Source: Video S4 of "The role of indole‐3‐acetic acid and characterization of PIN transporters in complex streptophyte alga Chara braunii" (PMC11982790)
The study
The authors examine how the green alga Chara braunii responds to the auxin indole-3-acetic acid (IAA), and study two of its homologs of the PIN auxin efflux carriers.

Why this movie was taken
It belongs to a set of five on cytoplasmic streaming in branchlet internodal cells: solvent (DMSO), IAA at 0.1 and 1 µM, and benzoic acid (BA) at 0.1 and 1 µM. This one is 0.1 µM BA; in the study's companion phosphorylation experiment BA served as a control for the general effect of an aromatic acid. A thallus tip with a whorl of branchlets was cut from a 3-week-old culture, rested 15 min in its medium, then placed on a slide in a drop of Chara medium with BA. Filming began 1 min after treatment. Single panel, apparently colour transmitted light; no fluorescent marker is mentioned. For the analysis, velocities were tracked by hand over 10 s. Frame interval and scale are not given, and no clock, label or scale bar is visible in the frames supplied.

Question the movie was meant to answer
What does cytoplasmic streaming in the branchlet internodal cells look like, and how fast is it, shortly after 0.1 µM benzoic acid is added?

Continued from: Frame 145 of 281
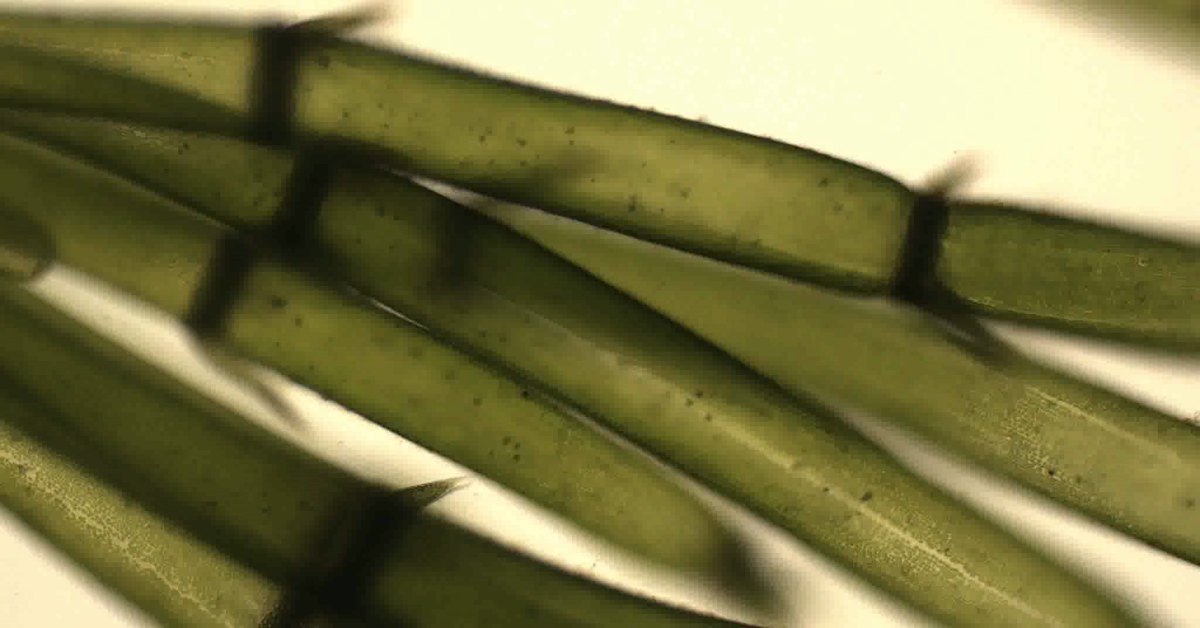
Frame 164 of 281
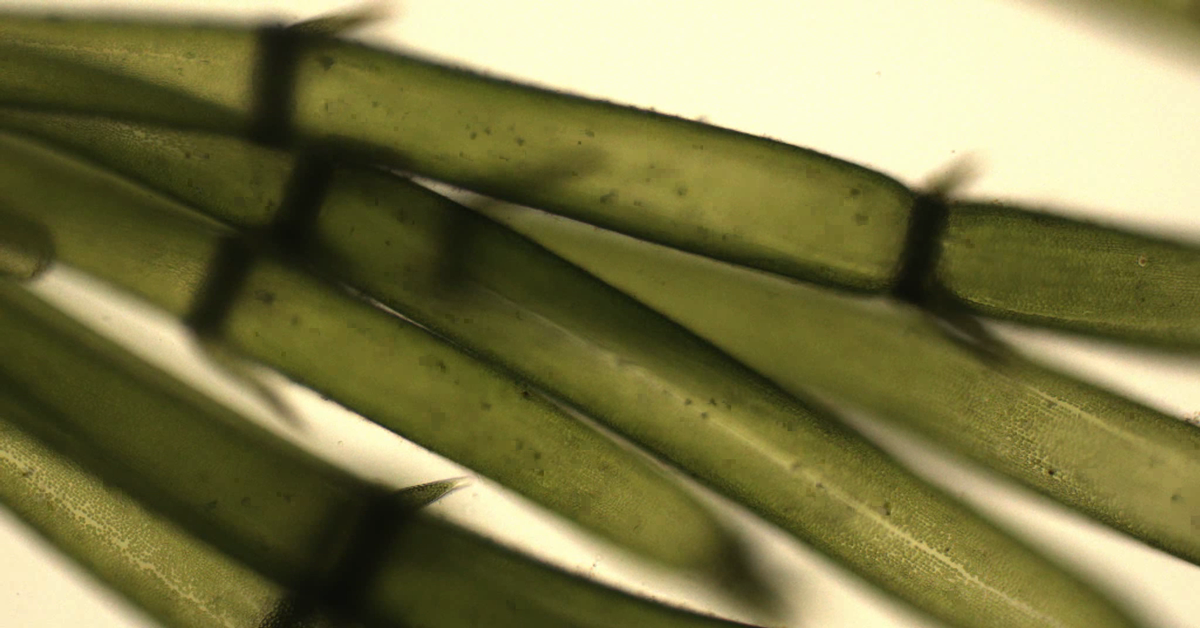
Rotational streaming keeps its pace, and beside the neutral line shear now separates inclusions that began as near neighbours. In that internode, the gap between two adjacent bodies roughly doubles as one moves tipward and the other barely moves. A third, just across the line, edges slightly baseward. This points to a steep velocity gradient, probably because oppositely polarised actin bundles adjoin there with little driving force between them.

In the uppermost branchlet, a body near one flank advances tipward by about a quarter of the cell's width, and one toward the opposite flank goes baseward by about a fifth, while a mid-cell body hardly shifts. The tipward body is nearing the node, where the belt should turn, but it has not turned yet. At the other end of the cell, bodies from the baseward stream close in on the basal node and begin to bend toward the tipward flank.

The step per frame resembles earlier stretches, so myosin drive probably remains steady under benzoic acid. The apparent burst of granules earlier brought no speed change in the followed tracers, consistent with an imaging cause.

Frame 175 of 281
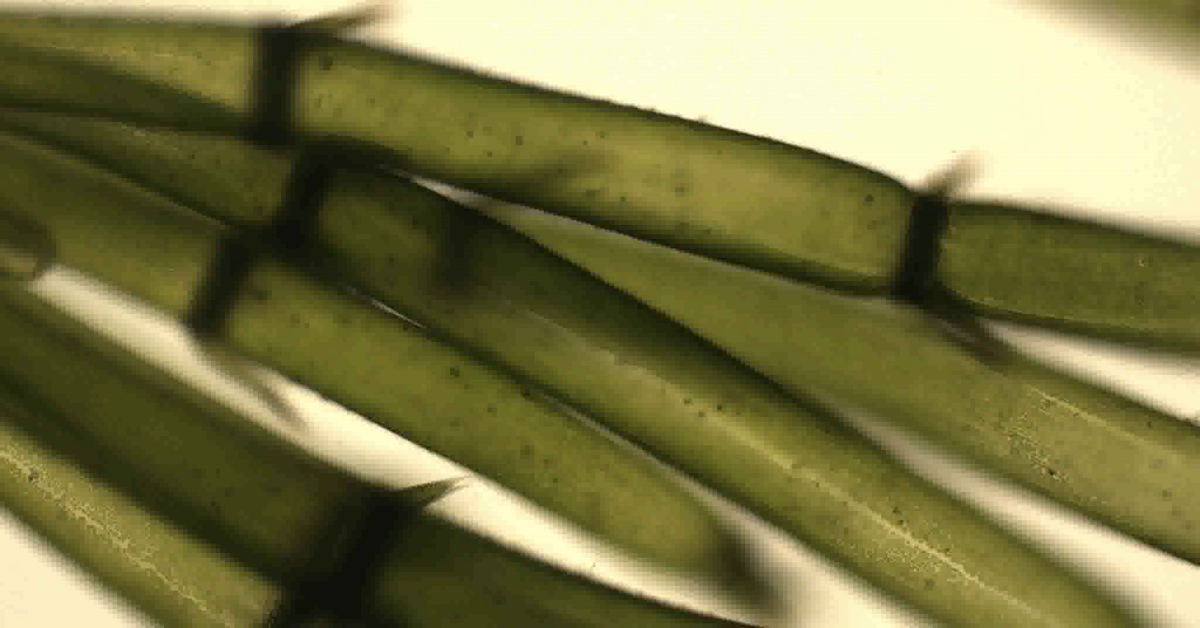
Rotational streaming continues at the same pace, and the tipward stream in the uppermost branchlet still runs on toward the end of the cell. The leading body there advances evenly by about a tenth of the cell's width, closes on the node without stalling and starts to veer slightly across the cell, so the drive along this arm probably stays effective close to the cell end. Toward the opposite flank, bodies move baseward by about the same amount, while the mid-cell body stays in place, as in earlier stretches. Near the basal node, bodies at the end of the baseward stream slow along the cell axis as they bend across it.

Beside the neutral line, shear keeps separating the two neighbouring inclusions: one moves tipward, widening the gap by roughly a third, while the other barely moves. This steady separation argues against random jostling and fits a persistent velocity gradient.

Myosin therefore probably keeps pulling steadily under benzoic acid, with no visible arrest or reversal. A modest change in speed cannot be tested from this interval.

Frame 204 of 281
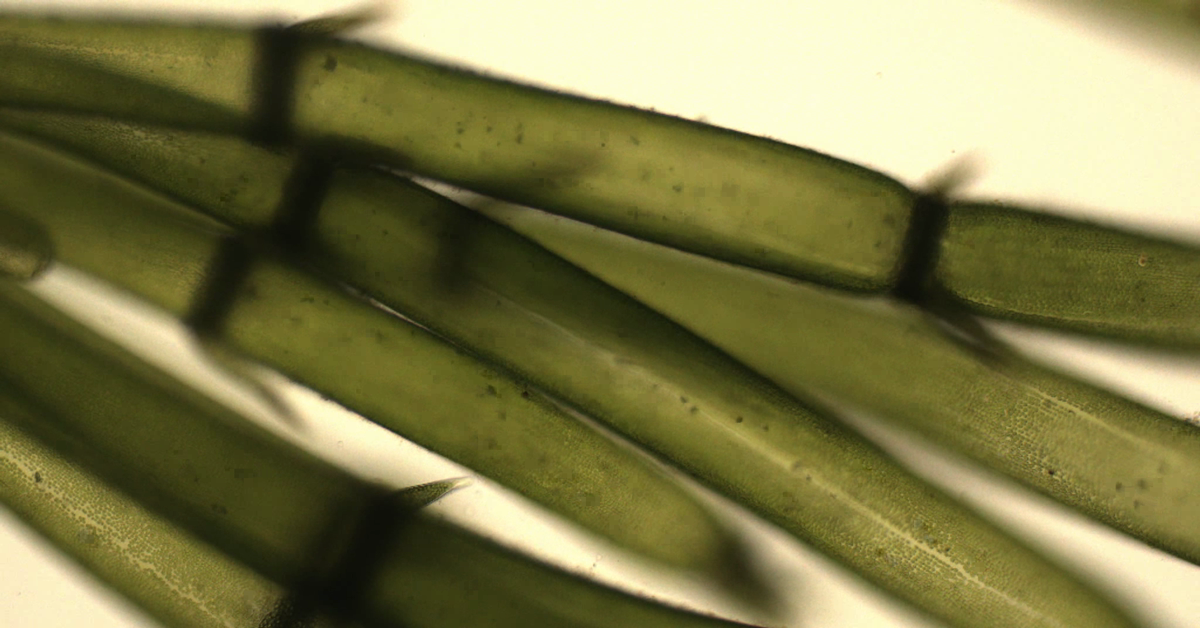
The rotating belt in the uppermost branchlet turns at both cell ends. The body that was approaching the tip-side node first continues tipward, then runs out of forward travel and moves across the cell, alongside the end wall, toward the flank where other bodies drift baseward. A second body just ahead of it rounds the same corner. At the opposite end, bodies delivered by the baseward stream reach the basal node and cross toward the tipward flank. The bends are continuous, with no visible halt, as expected if actin bundles curve round the cell ends and myosin keeps pulling along them. No single tracer is followed through a whole lap, but with opposed streams along the sides this supports a closed circuit.

In the internode with the neutral line, two bodies advance tipward nearly in step by about a fifth to a quarter of the cell's width, while two lagging bodies near the line barely shift, at most slightly baseward. Shear therefore persists, and benzoic acid visibly disrupts neither flow nor its direction.

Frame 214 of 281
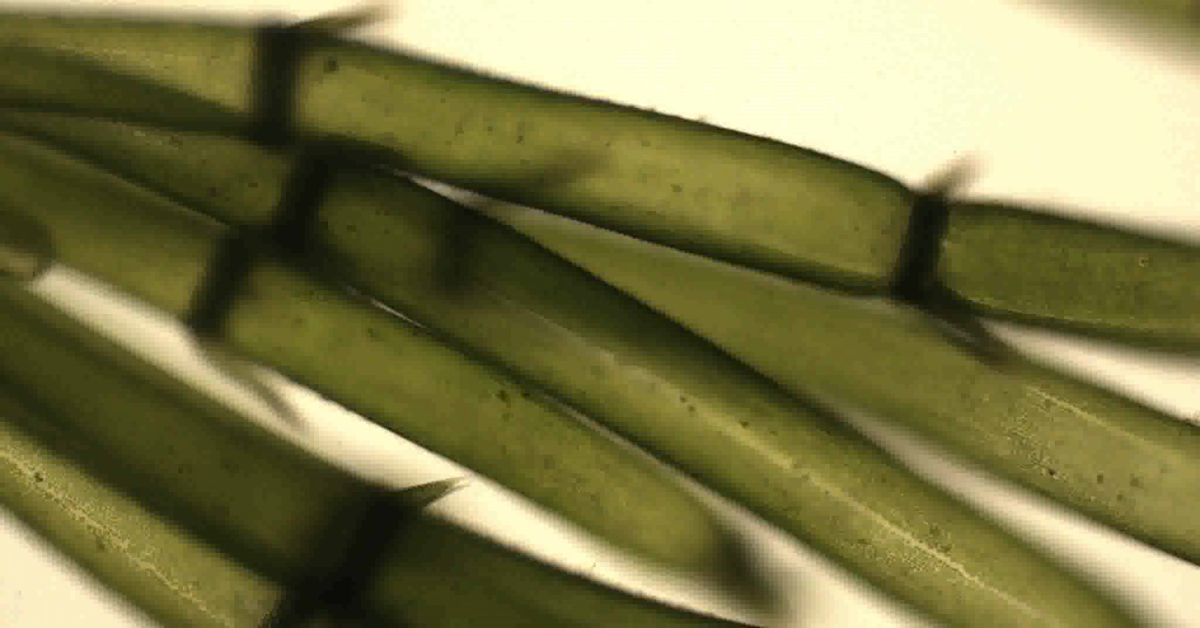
Rotational streaming runs on in the less exposed cells too. In the fourth internode, partly behind the one with the neutral line, a pair of bodies drifts baseward together by roughly a sixth of the cell's width, past a granule that stays put. Shared drift past a fixed landmark favours a common stream over individual jostling. In the shorter branchlet, another large body advances tipward by about a seventh of the cell's width, closing on the level of the fixed wall body.

In the uppermost branchlet, a mid-cell body is still stationary, but by the tip-side wall one body that had rounded the corner has begun to edge baseward while still moving across the cell, and the one behind it keeps crossing. This is the step that links the tipward to the baseward stream, although the shift is small and the picture blurs with compression. Beside the neutral line, bodies move tipward by less than a tenth of a width.

Several cells therefore keep flowing at once under benzoic acid, probably each on its own actin–myosin belt.

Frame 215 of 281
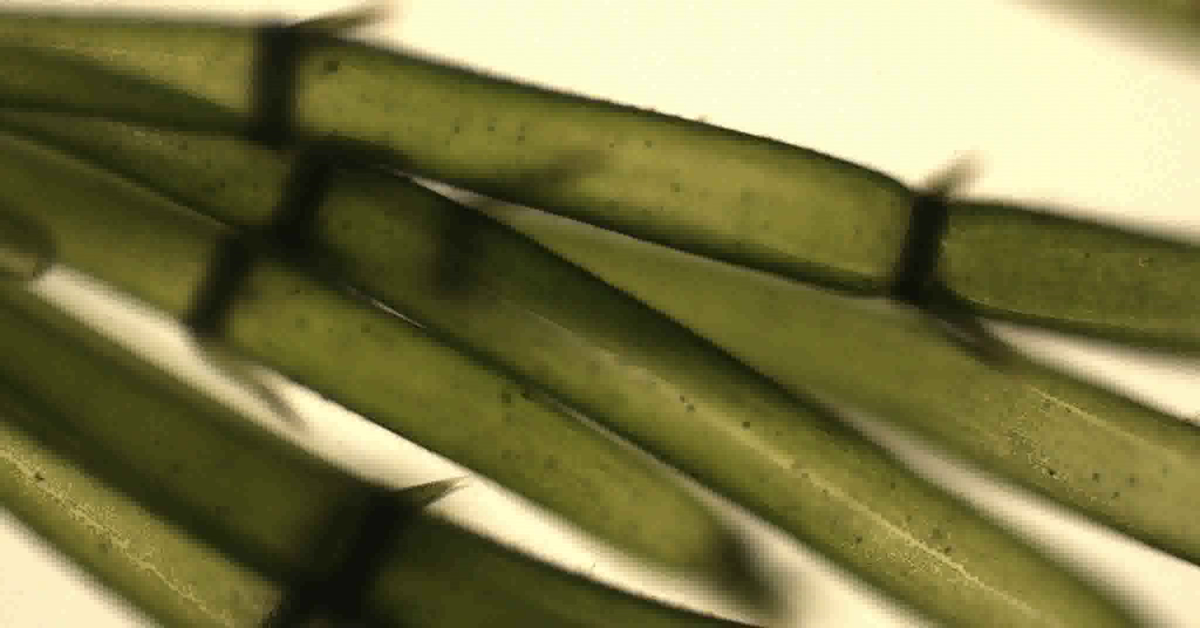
Rotational streaming shows no measurable advance over this single frame, since even the main streams should carry a body only one or two hundredths of a cell's width, and this is no evidence of a pause. The mid-cell body in the uppermost branchlet and the bodies beside the neutral line keep their places.

Small granules sharpen together in several internodes, as at the earlier compression refresh, so the cells have not gained inclusions. The mid-cell body survives this refresh too, so it is real material, probably in slow endoplasm at the neutral zone.

By the tip-side end wall, one small body persists, while the fainter patch nearer the wall largely fades. That fading follows the picture quality, and the patch had been followed as a distinct body through the sharp frames before, so it does not weaken the turn seen at this end. This step adds nothing about myosin speed under benzoic acid.

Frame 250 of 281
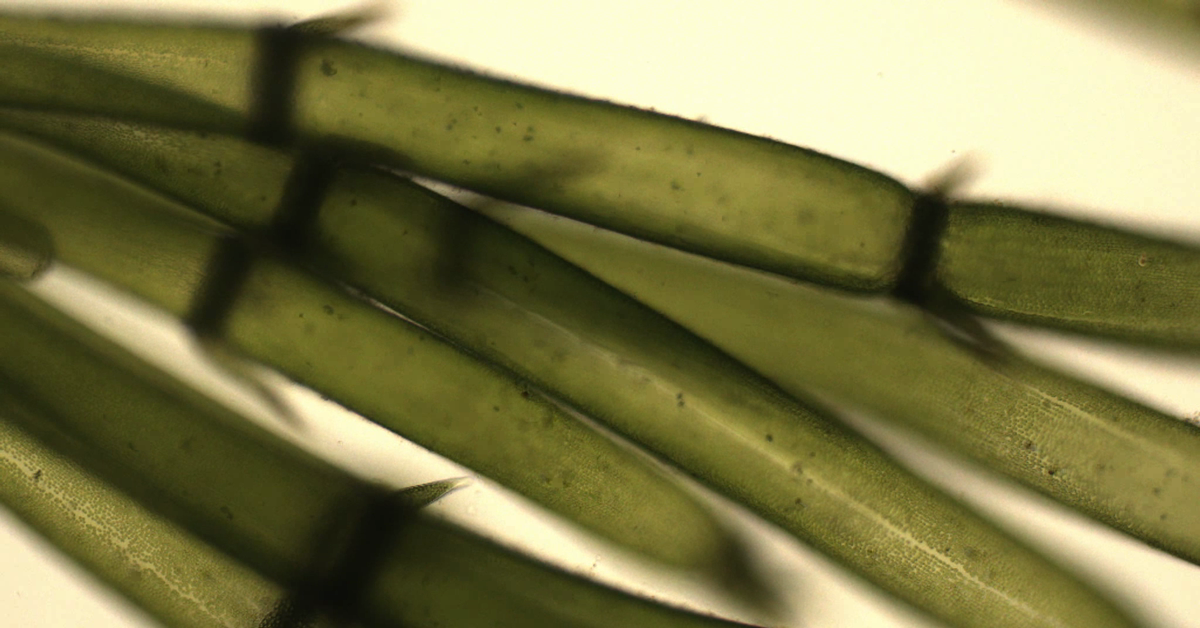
Rotational streaming continues with opposed motion on either side of zones that barely move. Beside the neutral line, one inclusion advances tipward in even steps by about a fifth of the cell's width, while of the close pair behind it one hardly shifts and the other slides slightly baseward to draw level. With the picture sharper, orderly chloroplast rows are visible flanking the line. In characean cells generally, actin bundles run along such rows, so probably the stationary cortex guides the flow here too.

In the uppermost branchlet, bodies that hardly moved mid-cell in the early frames now travel tipward by about a fifth of the cell's width as they shift toward that flank, so they had been idling in slow endoplasm, not anchored. At the tip-side end, a small body runs out of tipward travel and bends across the cell. In the shorter branchlet, a body that had drifted toward the base and stalled now heads tipward by about a tenth of a width, so it has changed streams. A large body passes well beyond the fixed wall body.

Steady flow suggests sustained myosin drive under benzoic acid.

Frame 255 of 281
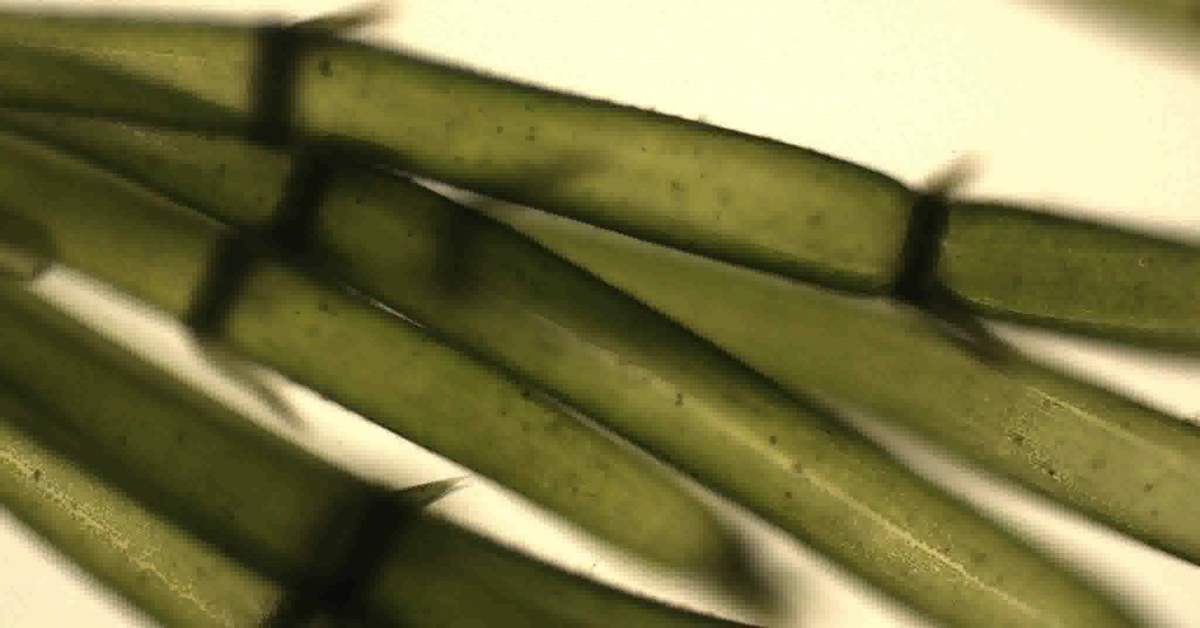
Rotational streaming probably continues unchanged. Over these five frames the inclusions near neutral zones should move only a few hundredths of a cell's width, and that is about what they do. In the internode with the neutral line, a body on one side creeps slightly baseward, while one across the line edges tipward, near the limit of what can be followed, and the close pair by the line holds its place. In the uppermost branchlet, a faint body near the tip-side end shifts tipward by about a twentieth of the width. These directions match the earlier streams, so nothing suggests that myosin has stalled or that the actin tracks have changed polarity under benzoic acid.

Fine granules and chloroplast rows blur across all the cells at once in the last frame. This is compression, not chloroplast rearrangement or loss of inclusions, and it leaves only the darkest tracers. So short and blurred an interval adds little about stream speed.

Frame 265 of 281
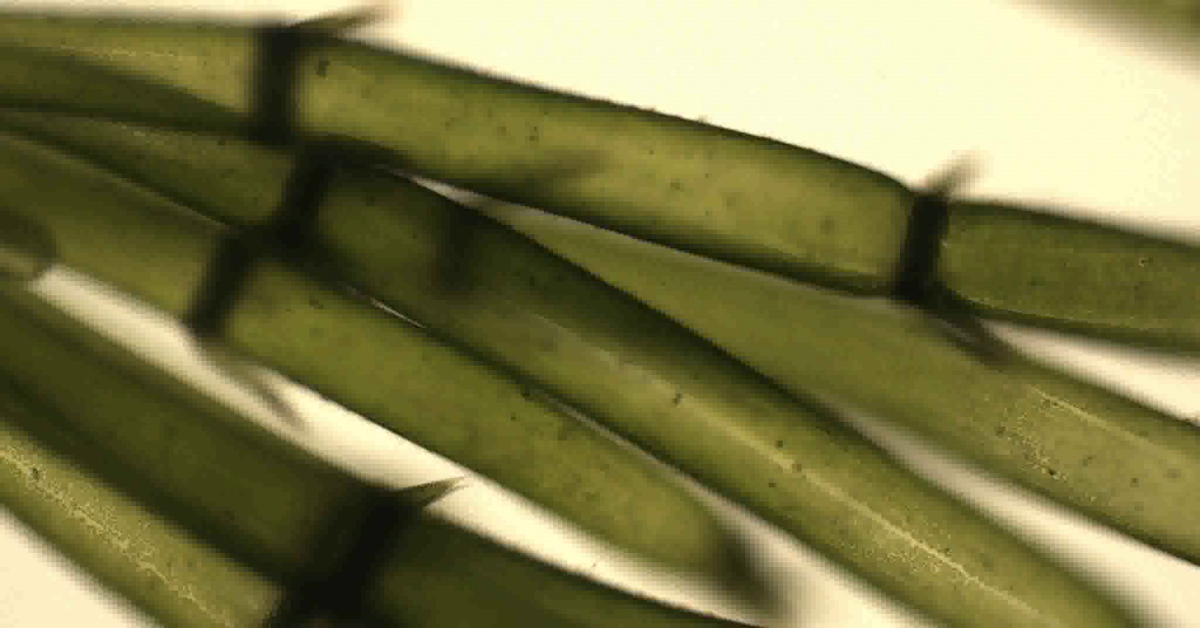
Rotational streaming keeps its pace, and the tipward arm of the uppermost branchlet gives the clearest evidence. The faint body near its tip-side end advances evenly toward the node by about a tenth of the cell's width. A blurred neighbour behind it creeps the same way more slowly, while the mid-cell body holds still. The moving leader looks softer than the fixed body, and it keeps up nearly the pace of the main streams although it lies close to the middle of the cell's face, where sharp bodies idle. It therefore probably rides at a different depth, carried by another part of the belt. Slow endoplasm beside a neutral zone best explains the fixed one.

Beside the neutral line, one body shifts baseward by only a few hundredths of a cell's width, matching its earlier direction.

The leading body has not reached the end wall, so it adds nothing yet on the turn that other bodies have made there. Nothing suggests arrest of myosin-driven flow under benzoic acid.

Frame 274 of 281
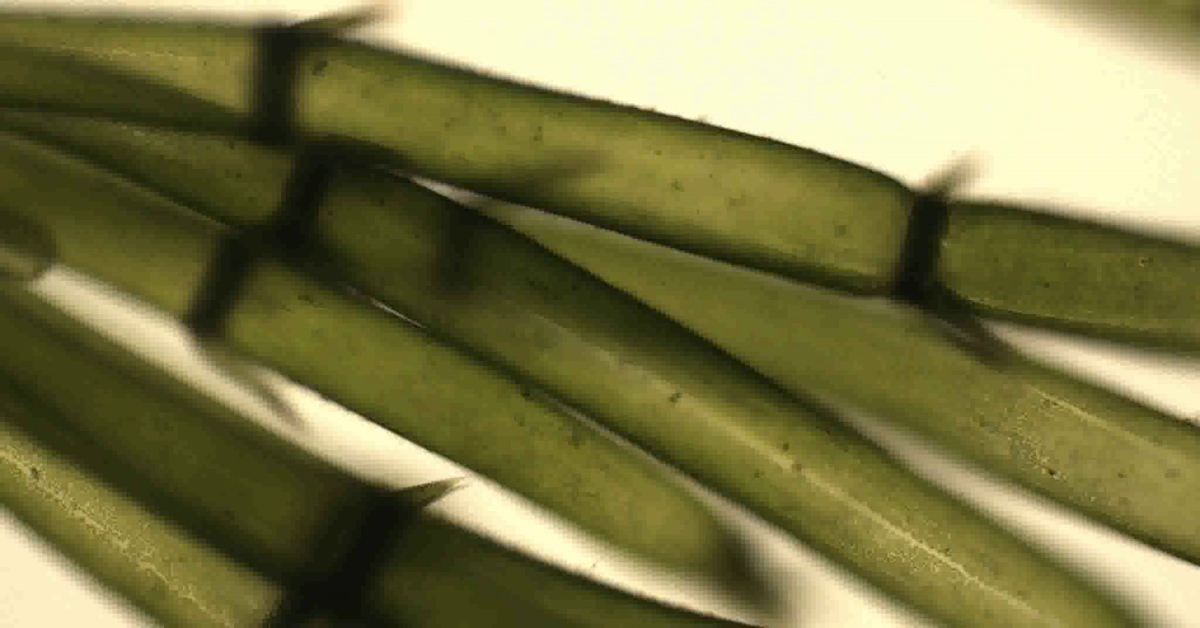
Rotational streaming runs on at its earlier pace, and the tipward stream of the uppermost branchlet still shows no slowing as it nears the cell end. The soft-edged leading body advances steadily by about another tenth of the cell's width, while its blurred neighbour creeps only a few hundredths the same way and the mid-cell body holds its place. Shear toward a neutral zone may explain part of this graded lag, but the leader's soft edge and its path near mid-cell make a difference in depth at least as likely. The leader remains roughly half a cell's width from the node, too far to have entered the turn there.

Beside the neutral line, one body edges very slightly baseward and another across it edges tipward, both small steps but in their established directions.

Actin polarity and motor drive have therefore probably not changed under benzoic acid. Matching steps argue against a progressive slowdown in this stream, but not against an offset from the DMSO control.

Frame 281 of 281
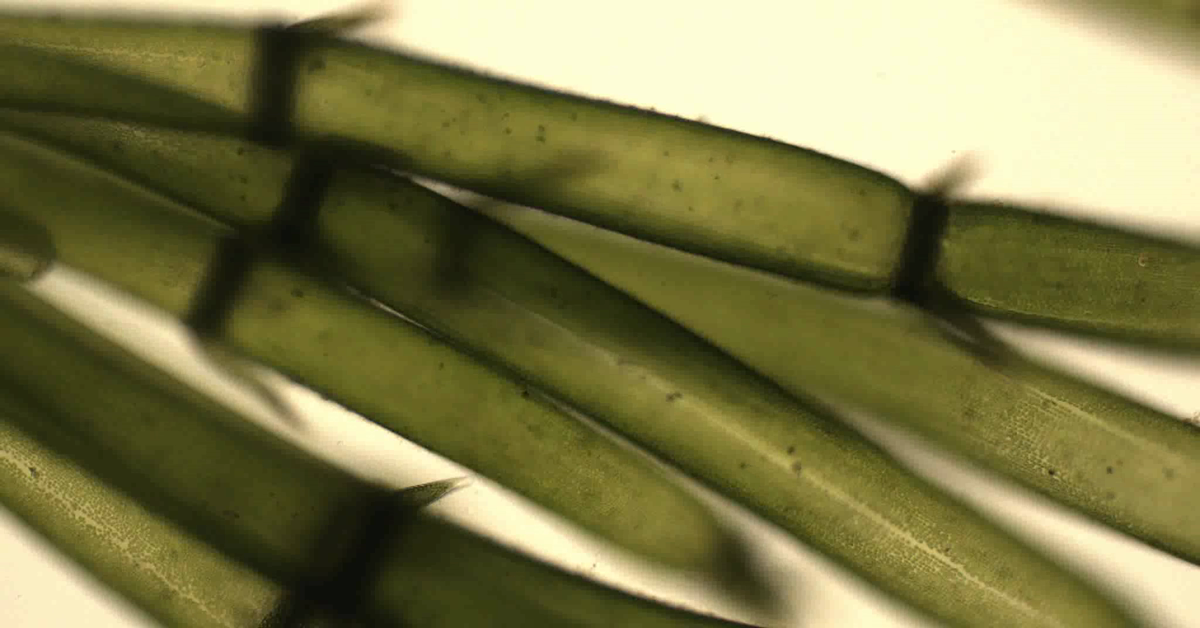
Rotational streaming is still running when the movie ends, with its earlier directions and pace. In the uppermost branchlet, the leading body in the tipward stream advances by about another tenth of the cell's width, while the mid-cell body holds its place. The leader is now a little under half a cell's width from the node and has not turned. Beside the neutral line, one body edges tipward and another very slightly baseward, and the close pair stays put. Chloroplast rows sharpen again in several cells as the compressed picture recovers.

Soon after 0.1 µM benzoic acid, then, several internodes sustain opposed streams, and in the uppermost one bodies have rounded both cell ends. No arrest, reversal of a stream or progressive slowing is visible, probably because myosin keeps walking along actin of unchanged polarity. Bodies in the flanks report the streams and those near neutral zones lag by shear, so only the flank bodies should be used for speed. How fast this is in absolute terms needs a scale and a frame rate, and any modest effect needs the DMSO and IAA movies alongside.

